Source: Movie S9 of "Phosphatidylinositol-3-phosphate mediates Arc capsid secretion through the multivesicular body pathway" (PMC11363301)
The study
The authors study Arc, a neuronal protein that can form virus-like capsids carrying RNA between cells. They use live imaging, biochemistry and genetics, largely in cultured human HEK293T cells, to ask where in the cell Arc capsids are assembled and how they leave it.

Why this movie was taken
It compares two markers of the endosomal system used in the study. A live HEK293T cell co-expresses EGFP-Rab7 (green; late endosome and multivesicular body marker) and mCherry-TSG101 (magenta; an ESCRT protein used as a multivesicular body marker). No Arc construct is listed for this cell; the caption also mentions JF549 HaloTag ligand, though no HaloTag protein is named, so that line may be carried over from other captions. Single merged two-colour panel, HILO (inclined light-sheet) microscopy. The printed clock runs from 0 to 199 s; the file has 2000 frames. A scale bar is shown, but its length is not stated for this movie.

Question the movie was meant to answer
Where are the Rab7 and TSG101 signals relative to each other in the cell, and how does each behave over time?

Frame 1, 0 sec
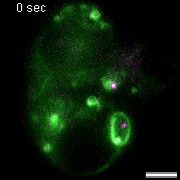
This HEK293T cell is sorting endosomal cargo, and two tagged proteins report on different parts of that work. Rab7 is a small GTPase: its GTP-bound form sits on the outer membrane of late endosomes, where it recruits effectors for motor transport and lysosome fusion, while GDI keeps the GDP-bound form soluble. TSG101, an ESCRT-I subunit, normally cycles from cytosol to the endosome surface, binds ubiquitinated cargo and helps bud vesicles into the lumen, making a multivesicular body. The movie asks whether the two share compartments and move together; with no Arc construct listed, the cell serves as a marker comparison.

At the start, Rab7 outlines several endosomes over a diffuse, probably cytosolic pool. One is greatly enlarged, with Rab7 along its limiting membrane and concentrated at one end, where a smaller endosome may be docked or a membrane domain has formed. TSG101 forms only two clear puncta: a bright one at the edge of a Rab7 cluster, and a fainter one within the outline of the large endosome. A weak, diffuse TSG101 patch at the base of the cell extension has no Rab7 outline, so it may be cytosolic or out of focus. The second punctum could be luminal, or on membrane above or below the focal plane; its motion should help decide. The large, almost signal-free region beside this endosome could be the nucleus or a giant vacuole. A dimmer oval in the far half of the cell could also be the nucleus, so neither is assigned.

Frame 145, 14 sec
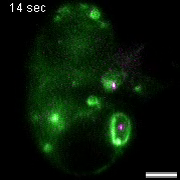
The two TSG101 sites behave differently, which suggests that the protein is held in different ways. Inside the outline of the enlarged endosome, the TSG101 punctum wanders back and forth in small steps, drifting from near one side toward the middle, while the Rab7-coated membrane around it barely moves. This looks like a small particle jiggling in a confined space, so it favours a vesicle or aggregate loose in the lumen. A patch sliding on membrane above or below the focal plane is still possible. It looks brighter and more compact from about 9 s, probably because it moved into better focus, since recruiting new TSG101 would not require it to move.

The other TSG101 punctum stays at the edge of its Rab7 cluster, as expected if it is tethered there. Most Rab7 endosomes also hold position, including the bright domain on the large one. A small Rab7 endosome in the thin cell extension fades, then reappears slightly farther out, probably after leaving the focal plane.

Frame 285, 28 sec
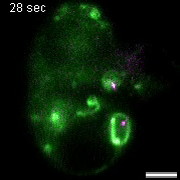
A small Rab7 endosome near the cell centre now carries a long, curved membrane tubule without detectable TSG101. At 14 s it shows only a short stub and a blurred Rab7 band along the later path. A spot sharpens at the far end by about 19-21 s, before the link between them becomes clear, and by 28 s Rab7 is continuous from endosome to tip. That order favours an existing tubule settling into focus over steady growth from the stub, though some extension or added Rab7 is possible. In other cells, motors pull such tubules from late endosomes along microtubules, and they can carry membrane away or lead to fission; no break is seen here.

In the enlarged endosome, the TSG101 punctum drifts from the middle toward the opposite wall from the thick Rab7 side, while the membrane stays put. This still fits a loose luminal particle. The other TSG101 punctum remains attached to its Rab7 cluster.

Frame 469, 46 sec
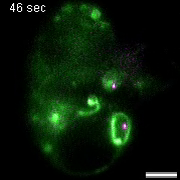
The Rab7 tubule is now a stable structure: from 28 to 46 s it keeps its length, hooked shape and link to the parent endosome, with no steady extension, retraction or break. This strengthens the view that an existing tubule came into focus earlier. A membrane tube pulled only at its tip tends to straighten, so the lasting bend suggests that it is held along its length, probably by microtubules or crowded neighbours. TSG101 remains undetectable on it.

In the enlarged endosome, the TSG101 punctum makes small back-and-forth steps near the wall opposite the thick Rab7 side, with a slight net shift along the long axis. A small vesicle free in watery fluid should roam the lumen within seconds, so my earlier "loose" reading needs qualifying: the particle may be large, tethered, or slowed by dense contents, or may sit on out-of-plane membrane. The other TSG101 punctum stays at its Rab7 cluster. The Rab7 endosome in the cell extension blurs again, probably leaving focus.

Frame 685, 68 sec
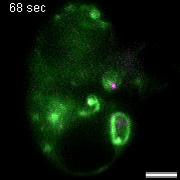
The TSG101 particle in the enlarged endosome has probably moved above or below the focal plane. It stays compact until about 57 s, dims and spreads near 61 s, and by 64-68 s is only a broad haze toward the end of the endosome opposite the bright Rab7 domain. The Rab7 membrane stays sharp, so the particle shifted in depth relative to its compartment, with no general loss of focus. This adds support for a luminal particle, though sliding over the curved membrane could look similar. Rapid TSG101 disassembly is another possibility; a sharp punctum returning would argue against it. Bleaching alone is unlikely, because the other TSG101 punctum stays bright at its Rab7 cluster.

The Rab7 tubule keeps its hook, but the stretch between bend and tip becomes faint by 64-68 s, and the tip lies slightly closer to the bend. The tubule may be tilting out of focus or thinning there; a break cannot be established yet.

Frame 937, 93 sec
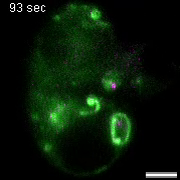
The TSG101 particle in the enlarged endosome has come back into focus, which makes the disassembly suggested as an alternative at 68 s unlikely. It stays a weak haze through about 80 s, is compact again by 85 s near the end opposite the bright Rab7 domain, and dims once more by 93 s. Reassembly at nearly the same place is possible, but one lasting particle moving in depth is simpler. It reappears away from the walls while the Rab7 rim is sharp, so a luminal position gains support. Because it is dimmer than before, it may still lie partly out of plane, and membrane above or below is not excluded. Its small steps and slow return again suggest restricted movement.

The Rab7 tubule keeps its hook and tip position, and a faint link between bend and tip persists, so there is no evidence of fission. Rab7 remains strongest on the stretch nearest the parent endosome. The other TSG101 punctum stays at its Rab7 cluster, consistent with stable attachment.

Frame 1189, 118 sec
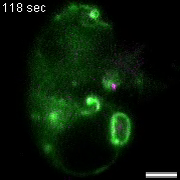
The TSG101 particle in the enlarged endosome is still mobile but remains enclosed by the Rab7 membrane. It moves from the end opposite the bright Rab7 domain back toward the middle by about 102 s, blurs, is partly compact again near 108-110 s, and is a dim haze by 118 s. Meanwhile the Rab7 rim stays sharp and in place. Repeated loss and recovery with slow reversal fits one lasting particle wandering in depth as well as sideways, probably in a crowded lumen. Membrane above or below the focal plane is still not excluded. Bleaching probably adds little, because the other TSG101 punctum and the diffuse TSG101 patch hold their intensity.

The bright Rab7 domain on this endosome starts to weaken at about 102-110 s, although it remains distinct. It may be leaving focus or losing Rab7.

The Rab7 tubule keeps its hook, but its distal end softens after about 106 s and lies clearly closer to the bend, which suggests slow retraction or curling, though tilting out of focus could add to it. A faint link to the bend persists, so fission is not evident. TSG101 at the other Rab7 cluster remains fixed, so the two TSG101 sites still differ in mobility.

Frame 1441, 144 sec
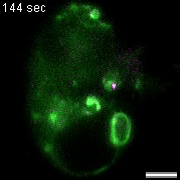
The enlarged endosome keeps its shape, but its Rab7 coat becomes more even. The weakened bright domain at one end is still distinct until about 131 s, then largely merges into the rim by 135-144 s. If it was a docked endosome, it may have moved out of plane or, less likely, fused; if a membrane domain, its Rab7 may have spread or been released. No departing vesicle is seen. The TSG101 particle inside fades from a weak haze to undetectable by about 134 s. The steady signal at the other TSG101 punctum makes simple bleaching unlikely, so the particle has probably moved far out of focus, or its TSG101 has dispersed or been degraded.

The Rab7 tubule stays bright near its parent, while its distal patch keeps shifting toward the parent. The reach from bend to tip is now about 70% of its length at 28 s. A faint link persists, so slow retraction or curling fits better than fission, though tilting could contribute.

The other TSG101 punctum stays put at the edge of its Rab7 cluster, consistent with attachment. It looks more mixed with Rab7 from about 135 s, but the isolated punctum inside the large endosome showed a similar apparent mixing when bright, so compression may account for this. The small Rab7 endosome in the cell extension begins to sharpen at about 144 s, probably returning to focus.

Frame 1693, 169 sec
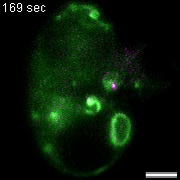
The distal part of the Rab7 tubule is still drawing in toward its parent. From about 160 s it sharpens into an arc curving back beneath the parent, while its tip keeps moving closer, so the reach from bend to tip is about 60% of that at 28 s. A faint link to the bend persists, so the patch was not a detached piece moving away; one continuous membrane that is retracting or curling fits best. The structure now looks like an almost closed ring around a dark centre, so my "tubule" label is less secure: it may be a tubule curled around an unlabelled organelle, or the limiting membrane of a round endosome seen in a changing section. TSG101 is still undetectable on it.

The enlarged endosome has an even Rab7 rim: its bright domain is briefly suggested near 150 s and gone by about 160 s. No TSG101 is detectable inside, which leaves the causes of both losses open. The other TSG101 punctum stays at the edge of its Rab7 cluster, which again points to stable attachment. The Rab7 endosome in the cell extension is sharp again without detectable TSG101.

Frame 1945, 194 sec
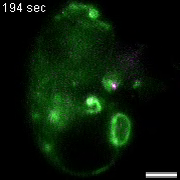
Two slow changes continue in the Rab7 compartments. The curved Rab7 structure still draws in: its tip is now only about half as far from the bend as at 28 s, and the link at the bend brightens, leaving a compact, nearly closed ring. This argues further against fission and favours retraction or curling, although a changing section through a round endosome is not excluded. On the enlarged endosome, a weaker bright Rab7 domain reappears from about 183 s at the same end as before. That favours a domain or docked endosome moving out of focus and partly back, over complete fusion or dispersal, though Rab7 could also have gathered there again. No TSG101 is detectable inside, so the particle's fate stays open.

TSG101 remains fixed beside its Rab7 cluster. Across the recording, these neighbours stay together for over three minutes at steady TSG101 intensity, which fits a lasting attachment rather than a chance encounter. Most Rab7 endosomes lack detectable TSG101. That suggests Rab7 marks a wider set of late endosomes. In EGF-stimulated human cells, TSG101 comes and goes on endosomes in slow waves (PMC6062606), so few sites may carry it at once, though overexpressed ESCRT proteins can also behave abnormally (PMC6827313). The diffuse TSG101 patch near the base of the cell extension still has no matching Rab7 outline.

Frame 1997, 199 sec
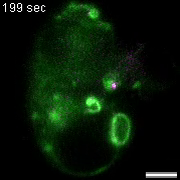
The endosomes hold their arrangement over these last 5 s. The curved Rab7 structure is continuous through its bend and along the distal arc, leaving only a small gap beside the bright domain. Continuity argues against fission; this closed shape, reached by gradual approach of the tip, fits a tubule that curled or retracted, though the rim of a round endosome would look similar in one optical section. The enlarged endosome ends with a Rab7 rim, a modest bright domain at its original end and no detectable TSG101 inside, so whether that particle left focus or lost its TSG101 stays unresolved.

The bright TSG101 punctum is still at the edge of its Rab7 cluster. In this cell, then, TSG101 is concentrated at two Rab7-associated sites, one stably attached and one that was mobile within an endosome's outline before it was lost, while most Rab7 membranes lack detectable TSG101. The two markers probably report overlapping but different states of late endosomes. One cell with tagged, probably overexpressed proteins cannot show how general this is.

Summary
This cell sorts endosomal cargo on Rab7-coated membranes. Rab7 directs late-endosome transport and fusion, while TSG101 helps bud cargo into the lumen. At 0 s, Rab7 outlines several endosomes, one greatly enlarged, over a diffuse pool. TSG101 forms just two clear puncta. One stays at the edge of a Rab7 cluster until 199 s at steady intensity. The other wanders within the outline of the enlarged endosome, blurs at about 61-80 s, refocuses near 85-90 s, is partly compact again near 108-110 s and is undetectable from about 134 s. Movement out of focus, dispersal or degradation could explain that final loss; bleaching is unlikely because the other TSG101 signals hold.

Most Rab7 endosomes hold position, but two change shape or coat. A small one shows a hooked extension by 28 s. From about 100 s its tip draws in steadily, halving its distance from the bend by 194 s and leaving a compact, nearly closed ring. Retraction, curling or a changing optical section could explain this; fission was not seen. The enlarged endosome's bright Rab7 domain weakens from about 102-110 s, merges largely into the rim by 135-144 s, and partly reappears at the same end from about 183 s.

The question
The movie answers this partly. TSG101 is concentrated at two Rab7-associated sites, but mostly beside or inside Rab7 membrane rather than along it. One punctum adjoins a Rab7 cluster throughout (for example at 0, 46, 93, 169 and 199 s). It appears to overlap Rab7, but the isolated punctum looks similarly mixed, so compression makes true overlap uncertain. The other lies within the enlarged endosome's Rab7 rim (0, 46 and 93 s) and moves while that rim stays put. Most Rab7 endosomes lack detectable TSG101, and a diffuse TSG101 patch, present throughout, has no matching Rab7 outline. The markers are therefore related but not interchangeable here. One optical section of one cell cannot prove a luminal position or show how typical this is, and overexpression may alter both patterns.

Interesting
First, TSG101 may lie inside an endosome. ESCRT-I normally works on the cytosolic face, so a luminal punctum could be TSG101 enclosed in an intraluminal vesicle or aggregate; other live imaging also raised the idea that TSG101 is carried into intraluminal vesicles (PMC6062606). Confidence is moderate for the lumen and low for its identity. Fast volumetric imaging with a membrane dye, then correlative electron microscopy, would test it.

Second, the hooked Rab7 structure may be a tubule that retracts or curls back towards its parent endosome, perhaps as motor pulling weakens. Late-endosome tubules in other cells need microtubules and a kinesin (PMC10203878). It could instead be one rim seen in changing section. Confidence in the inward movement is high, but in its cause low. Volumetric imaging with labelled microtubules would separate these; kinesin or dynein inhibition would test pulling.

Third, the bright Rab7 domain on the enlarged endosome fades and partly returns. A docked endosome or domain may have left the plane and come partly back, or Rab7 may have dispersed and gathered again. Confidence in the fading is high, in the partial return moderate, and in the mechanism low. Volumetric imaging with a luminal cargo dye would separate docking from fusion, and photobleaching Rab7 would measure its exchange.

